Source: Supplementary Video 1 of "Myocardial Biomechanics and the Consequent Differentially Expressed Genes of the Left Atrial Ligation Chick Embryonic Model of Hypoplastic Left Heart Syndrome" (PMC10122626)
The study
The authors tie a suture around the left atrium of chick embryos at stage HH21 (left atrial ligation, LAL), a mechanical model of hypoplastic left heart syndrome, and compare the mechanics and gene expression of the ventricle with normal embryos.

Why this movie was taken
It goes with the description of the cardiac motion-tracking algorithm. Hearts were imaged in the egg at HH25 (day 4.5) by high-frequency B-mode ultrasound (30-70 MHz), in planes 50 µm apart, more than 20 cardiac cycles per plane, then averaged into a single cycle. Grey is the ultrasound signal. Red is a computed overlay, not a stain: most likely the segmented ventricle, with a paler outer region (wall, out to the epicardial boundary) and a darker inner region (blood space), animated by the tracking. One image plane is shown. The number on top (1 to 30) is probably the frame or phase index within the cycle; no time or scale is printed. Whether this embryo is normal or LAL is not stated.

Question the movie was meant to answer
How well does the tracked outline follow the ventricle in the ultrasound images over the cardiac cycle?

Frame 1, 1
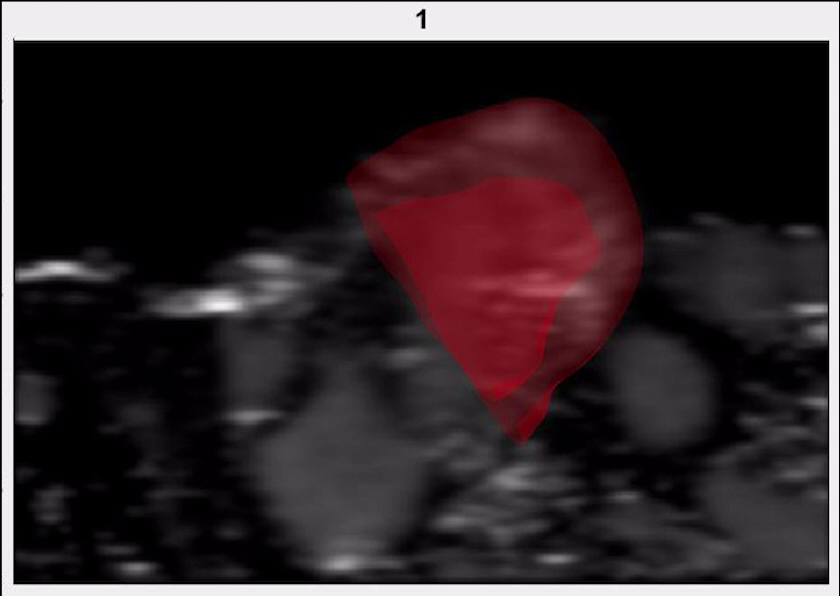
The ventricle of a day-4.5 chick embryo is the pump here. Its segmented blood space takes up a little under half of the modelled cross-section and the rest is wall. One frame cannot show whether the chamber is filling or emptying; that needs the motion of both borders.

At this stage, septation is incomplete. Blood passes from the atria through the atrioventricular canal, between cushions that act as primitive valves, into the ventricle, and leaves by the outflow tract. Known anatomy gives the wall a thin compact layer of cardiomyocytes lined by a spongy mesh of trabeculae, which help drive contraction. The paler overlay follows a thick, echo-bright wall along the free, curved side. Streaks crossing into the inner region are probably trabeculae, so the line between wall and blood is partly a choice of the segmentation. The straight margin opposite probably marks where the model is cut off toward the inlet or outlet, rather than real wall. Smooth grey bodies nearby are probably blood-filled atria or vessels, as nucleated red cells scatter high-frequency ultrasound.

Ligating the left atrium redirects inflow and alters ventricular load; tracking wall motion lets that load be estimated. Whether this heart was ligated is not stated.

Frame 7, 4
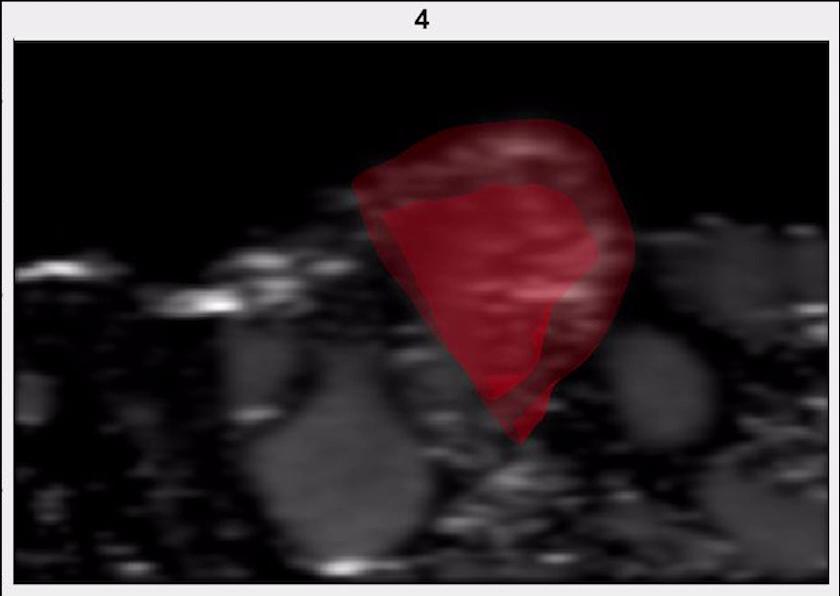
The ventricle is contracting, fastest at the start: its free wall draws inward at the outer curve while the margin near the inlet and outlet hardly moves, and the modelled cross-section loses about a tenth of its area. The large smooth body below, probably an atrium, broadens and rounds out, as expected if it refills while the ventricle ejects.

The tracked epicardial border moves in more than the blood-space border, so the modelled wall thins over the outer curve. Solid muscle should thicken as it shortens. A spongy wall could instead lose volume, because contracting trabeculae squeeze out the blood held between them; in zebrafish embryos, trabecular contraction does squeeze fluid in these spaces (PMC9203006). Echo-bright streaks within the blood space also sharpen, probably trabeculae crowding together, so the inner outline may understate how much the true cavity is emptying. Tissue moving through the image plane, or lag in the tracked inner border, could also explain the thinning. The outer outline follows the wall's bright echo well.

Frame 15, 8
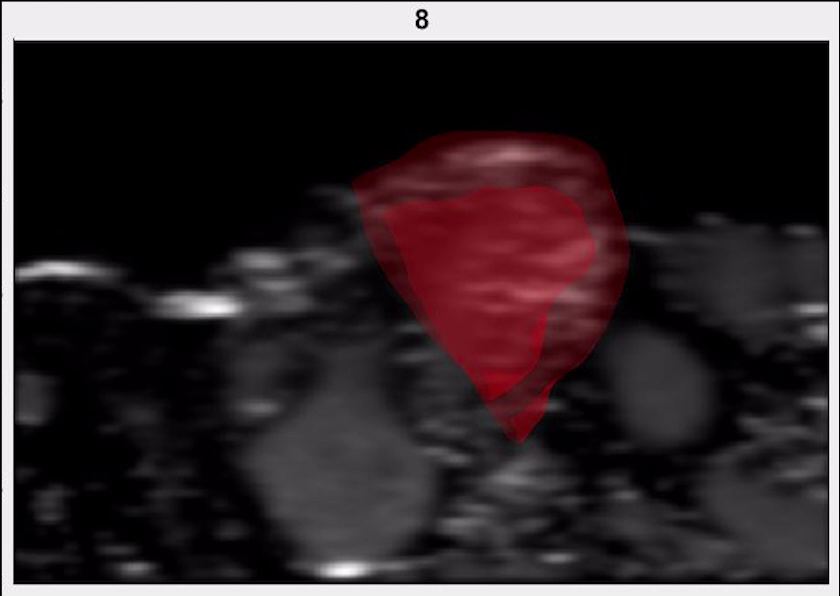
The ventricle reaches the end of its shortening: the free wall's inward movement comes early in this interval, the modelled cross-section is smallest around clock 7, and then the outer curve flattens and nearly stops. Cardiomyocytes are probably near the end of shortening in this region, although a pause before further ejection is possible.

The wall closes onto its spongy interior. Its bright outer echo moves inward a little while the deeper streaks stay almost in place and those under the dome grow clearer, consistent with trabeculae packing together as blood leaves the spaces between them. Trabeculae turning into the image plane would look similar.

The tracked blood space no longer shrinks, so the modelled wall thins further. At the dome the outer outline moves in about twice as far as the brightest wall echo, so part of that thinning may come from the tracking. The inner outline cannot by itself show how much blood was ejected.

The probable atrium widens slightly, consistent with continued filling. A smaller smooth body beside it fades, perhaps a chamber or vessel losing blood or leaving the plane.

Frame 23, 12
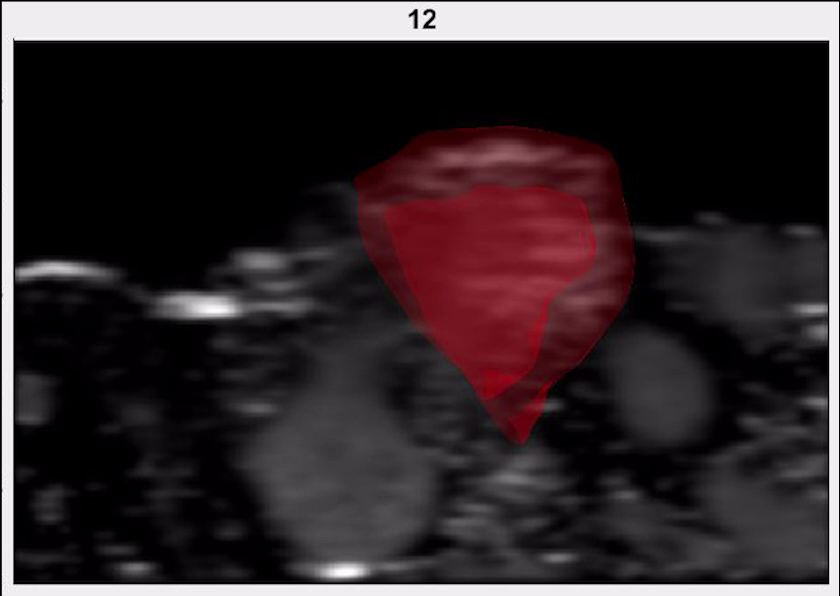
The ventricle has probably passed its smallest size and begun to relax. The free wall holds almost still at first, then its tracked epicardial border moves outward, slightly at the outer curve and more clearly at the shoulder. The stall at clock 8 therefore now looks like end-contraction rather than a pause before more ejection.

As cardiomyocytes clear calcium and release tension, elastic recoil would let the wall spring out and draw blood in. The streaks inside lose contrast and the wall echo spreads into layers, as expected if trabeculae separate and blood re-enters between them; tissue shifting through the plane could do the same. A smooth grey haze also spreads from the probable atrium toward the ventricle, perhaps blood heading for the atrioventricular canal, though the atrial body has not visibly shrunk.

The tracked blood space barely changes, so the modelled wall thickens, the reverse of its earlier thinning. At the outer curve the outline moves slightly ahead of the brightest wall echo, so early recoil there may be a little overstated.

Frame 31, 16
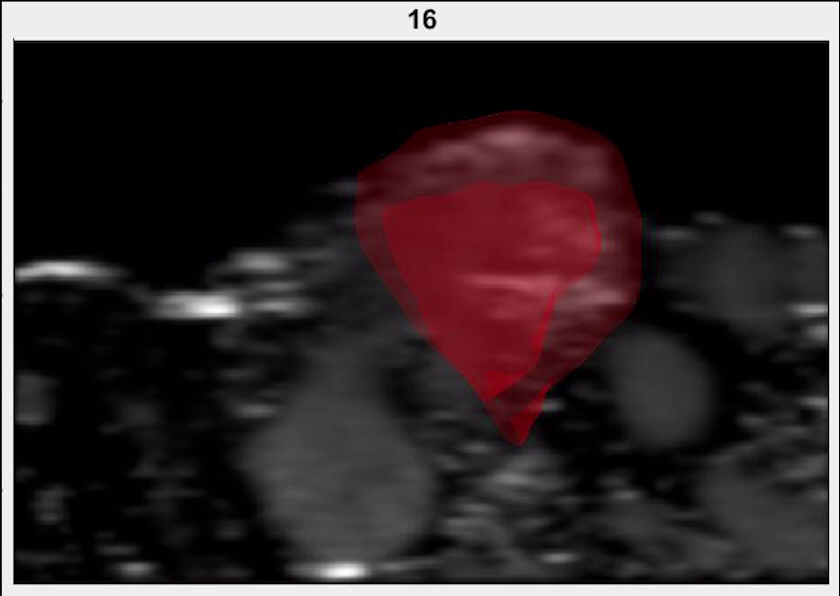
The ventricle keeps relaxing, and recoil now involves the whole free wall. The outer curve moves outward steadily and regains its dome, while the side wall shifts out less and the margin near the inlet and outlet stays put. The wall's brightest echo moves the same way, so this is tissue motion, not just the overlay.

Beneath that echo the layered bands blur into an even grey, probably because blood is refilling the spaces between trabeculae. The tracked blood space widens only slightly, so the modelled wall thickens; much of that gain may be blood rather than muscle. The probable atrium barely changes, so this plane does not show which chamber supplies the inflow.

One streak deep in the ventricle sharpens as others fade, which weakens my earlier use of streak contrast as a sign of crowding; a trabecula turning or moving into the plane fits as well. The outer outline still runs slightly ahead of the brightest echo, though dimmer outer wall may fill that gap.

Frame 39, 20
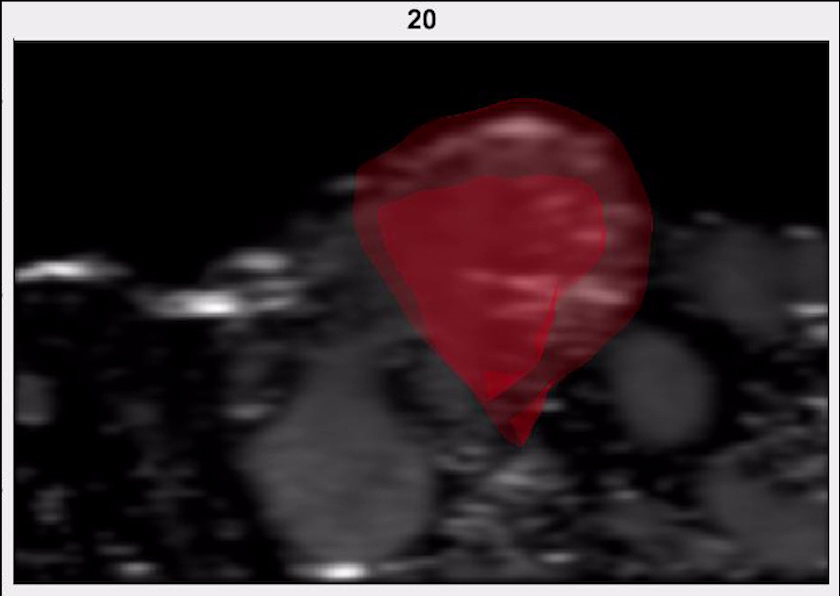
The ventricle is still expanding, and recoil is probably giving way to slower, sustained filling. The dome's wall echo is at first carried outward quickly, then climbs about a quarter more slowly and at an even pace, while the side wall bulges outward and the margin near the inlet and outlet stays nearly fixed. The probable atrium keeps its width, so this plane shows no atrial push. Blood may be drawn through it as fast as it arrives: in normal HH25 hearts, some ventricular inflow was inferred to come from the veins through the atria without atrial propulsion (PMC6889516). Emptying outside this plane is also possible.

The tracked epicardial border moves out about twice as far as the blood-space border, so the modelled wall thickens slightly further. Filling should stretch and thin solid muscle, so blood re-entering the spongy layer remains the better explanation. Streaks near the side wall become sharper during this expansion, which further weakens my use of streak contrast as a sign of trabecular crowding.

The brightest wall echo rises almost as far as the outer outline, so their gap is not growing appreciably; the tracking follows this motion well.

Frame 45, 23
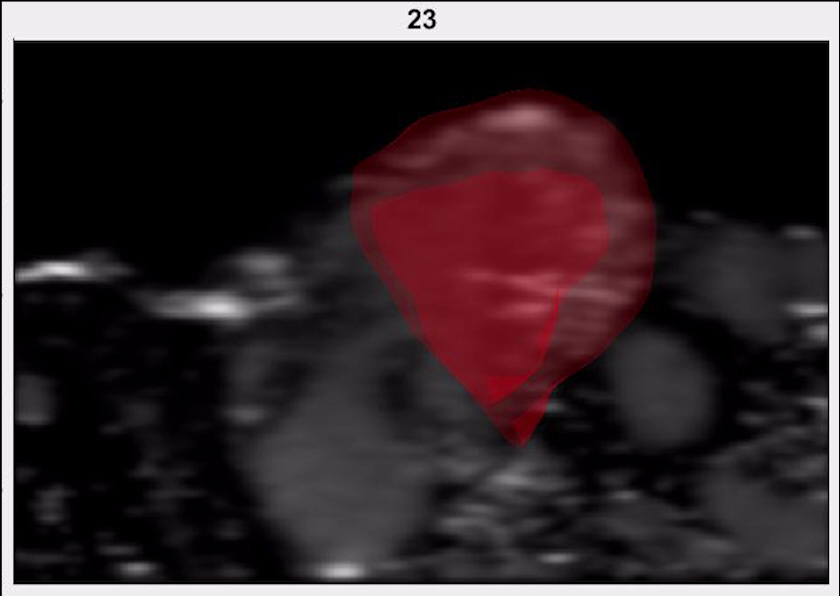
The ventricle keeps filling, and filling now quickens: the blood space widens roughly 40% faster per clock step than between clocks 16 and 20, and the dome's wall echo speeds up as clock 23 is reached. The inner border follows the outer wall almost as far and also spreads at the shoulder near the inlet and outlet, so the modelled wall gains little further thickness over the dome. The spongy layer may be approaching its refilled volume, so that more of the incoming blood enlarges the central cavity, although the smooth tracking could give the same shift.

The probable atrium may now be starting to empty: its lower part tapers, its edge on the ventricular side softens, and grey haze begins to fill the dark gap between it and the ventricle. The start of this narrowing coincides with the quickening of the wall echo, which would suit atrial contraction pushing blood through the atrioventricular canal. An atrium sliding through the plane could look similar, and flow itself is not seen.

Trabecular streaks near the side wall fade while a deeper one stays clear. The brightest wall echo rises as far as the outer outline overall, but the outline is slowing just as the echo speeds up.

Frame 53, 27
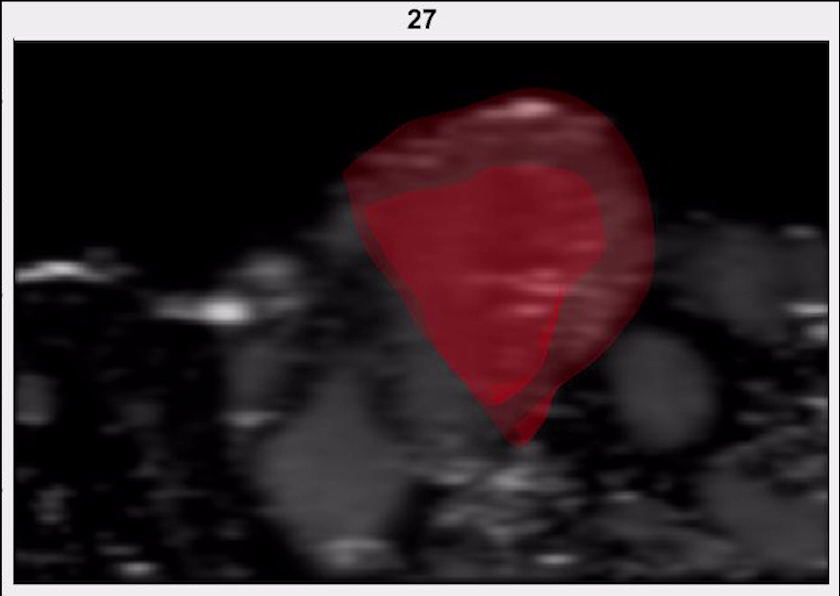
The probable atrium is now contracting and helping to top up the ventricle. Its sides draw in by about a fifth across its lower body, its echo-bright floor rises, and its upper end shrinks to a tapered neck. Such shrinkage from several sides fits atrial muscle squeezing blood out better than the one-sided sliding I allowed for at clock 23, although motion through the plane is not excluded. Grey haze goes on filling the gap beside the ventricular inlet, perhaps blood on its way in. In normal HH25 chick hearts, atrial stroke volume averaged about three quarters of the ventricular one, but the expanding ventricle also drew blood directly from the veins late in filling (PMC6889516), so the atrium need not be the only driver.

The ventricle reaches its fullest state within this interval. The modelled cross-section and its blood space are largest near clock 25, then ease back slightly as the cut margin near the inlet moves in, while the shoulder keeps spreading. At the dome the blood-space border rises more than the outer border.

The brightest wall echo at the dome keeps rising until about clock 26 although the outer outline has nearly stalled, and the gap between them narrows. The tracking may therefore understate late expansion here, after running slightly ahead during early recoil.

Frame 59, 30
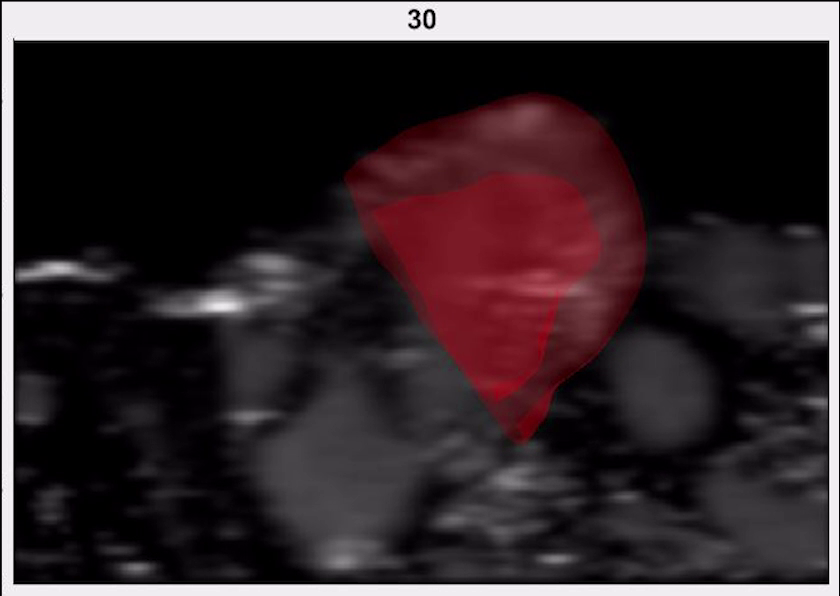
The ventricle is contracting again. The blood space has been shrinking since the interval began and loses about an eighth of its modelled area, as its shoulder pulls back and the margin near the inlet moves in. The dome barely moves at first, then it draws inward with the side wall. The outline ends only slightly larger than at clock 1, so the cycle closes smoothly and clock 1 falls within contraction.

The probable atrium starts to broaden again and its floor descends, as expected if atrial muscle relaxes and refills as the ventricle activates. An echo-bright spot appears between the two chambers, perhaps cushion tissue closing the atrioventricular canal, but it could be tissue entering the plane.

The modelled wall thins along the side but not at the dome, where both borders move in similarly. The modelled wall as a whole loses only a few percent of its area, so early contraction seems to draw on the central cavity first, with little sign yet of blood squeezed from among trabeculae. The dome's main echo broadens and dims, and moves inward about twice as far as the outer outline. The tracking gets the direction of this reversal right but may understate its speed, although the blurring makes the echo's position less certain.

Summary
The day-4.5 ventricle works as a pump with a spongy lining: cardiomyocytes shorten to eject blood, then relax so that it refills, probably from the atrium through the atrioventricular canal. Contraction was already well under way at clock 1, when the blood space had lost about a fifth of its largest area. The free wall drew in quickly to clock 4 and slowed by clock 8; the modelled section was smallest near clock 7 and the dome lowest near clock 9. Recoil began by clock 12 and involved the whole free wall by clock 16. The dome's wall echo then rose more slowly, and sped up again around clocks 22-24. The tracked section was largest near clock 25, about a third above its smallest area, and the dome's echo peaked near clocks 26-27. By clock 30 the wall was moving inward again, close to its clock 1 shape, as a closed averaged cycle should be.

The probable atrium broadened while the ventricle contracted, stayed wide through most of ventricular filling, narrowed from about clock 22 to 28, and was only starting to widen by clock 30. This suggests that atrial contraction tops up the ventricle late, but flow and valve action were not seen directly. Movement through the plane remains an alternative throughout.

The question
The movie answers this partly. The outer outline follows the free wall's direction and overall size of motion well: at the dome it and the brightest echo travel similar distances (clocks 1-9 inward, then outward). Timing is less exact. The outline moves about twice as far as the echo late in contraction (clocks 4-8), slightly leads it in early recoil (clocks 8-12), stalls while the echo is still rising (clocks 23-26), and moves inward only about half as far at clocks 27-30. The gap between them changes by about a quarter of the dome's excursion. Changes in echo shape add some uncertainty. A smooth cyclic motion model, as used in related tracking of embryonic chick hearts (PMC6889516), could blunt such brief changes in speed.

The inner outline cannot be judged well, because trabeculae and blood share no clear edge and echo streaks cross it throughout. The straight margin toward the inlet and outlet is probably a model cut, so it does not test wall tracking. One averaged plane, without an independent tracing, gives no measured error; a related method matched manual segmentations of day-4.5 chick hearts with an average overlap (Dice) near 0.9 (PMC7595231).

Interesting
1. The modelled dome wall thins by roughly a third in contraction (clocks 1-8) and rethickens in relaxation (clocks 12-20), opposite to solid muscle. The two layers also take turns: about three quarters of the blood-space loss occurs between clock 25 and clock 1, while most of the modelled wall's loss comes after clock 1. The central cavity may empty first and the trabecular spaces second. Confidence is moderate for the outline changes but low for the cause, since the inner border may lag. Contrast-labelled blood, or optical coherence tomography of wall and trabeculae, could test it.

2. The ventricle's dome echo moves outward in two quick phases, with the second (clocks 22-24) matching the start of atrial narrowing. Early recoil followed by an atrial push would explain this. Doppler at HH21 shows separate early and atrial inflow peaks in control hearts, with a lower atrial peak after left atrial ligation (PMC7979615), whereas chamber volumes in normal HH25 hearts showed no such division (PMC6889516). Confidence is moderate for the timing and low for the cause. Doppler at the atrioventricular canal, with chamber volumes from all planes, could test it in normal and ligated embryos.

3. An echo-bright spot between atrium and ventricle brightens at clocks 29-30, is bright during contraction (clocks 1-8, fading toward the end), and is faint through filling (clocks 10-26). Cushion tissue meeting to close the canal could do this, but so could tissue moving through the plane. Confidence is low. Neighbouring planes, with flow mapped at the canal, could separate these.

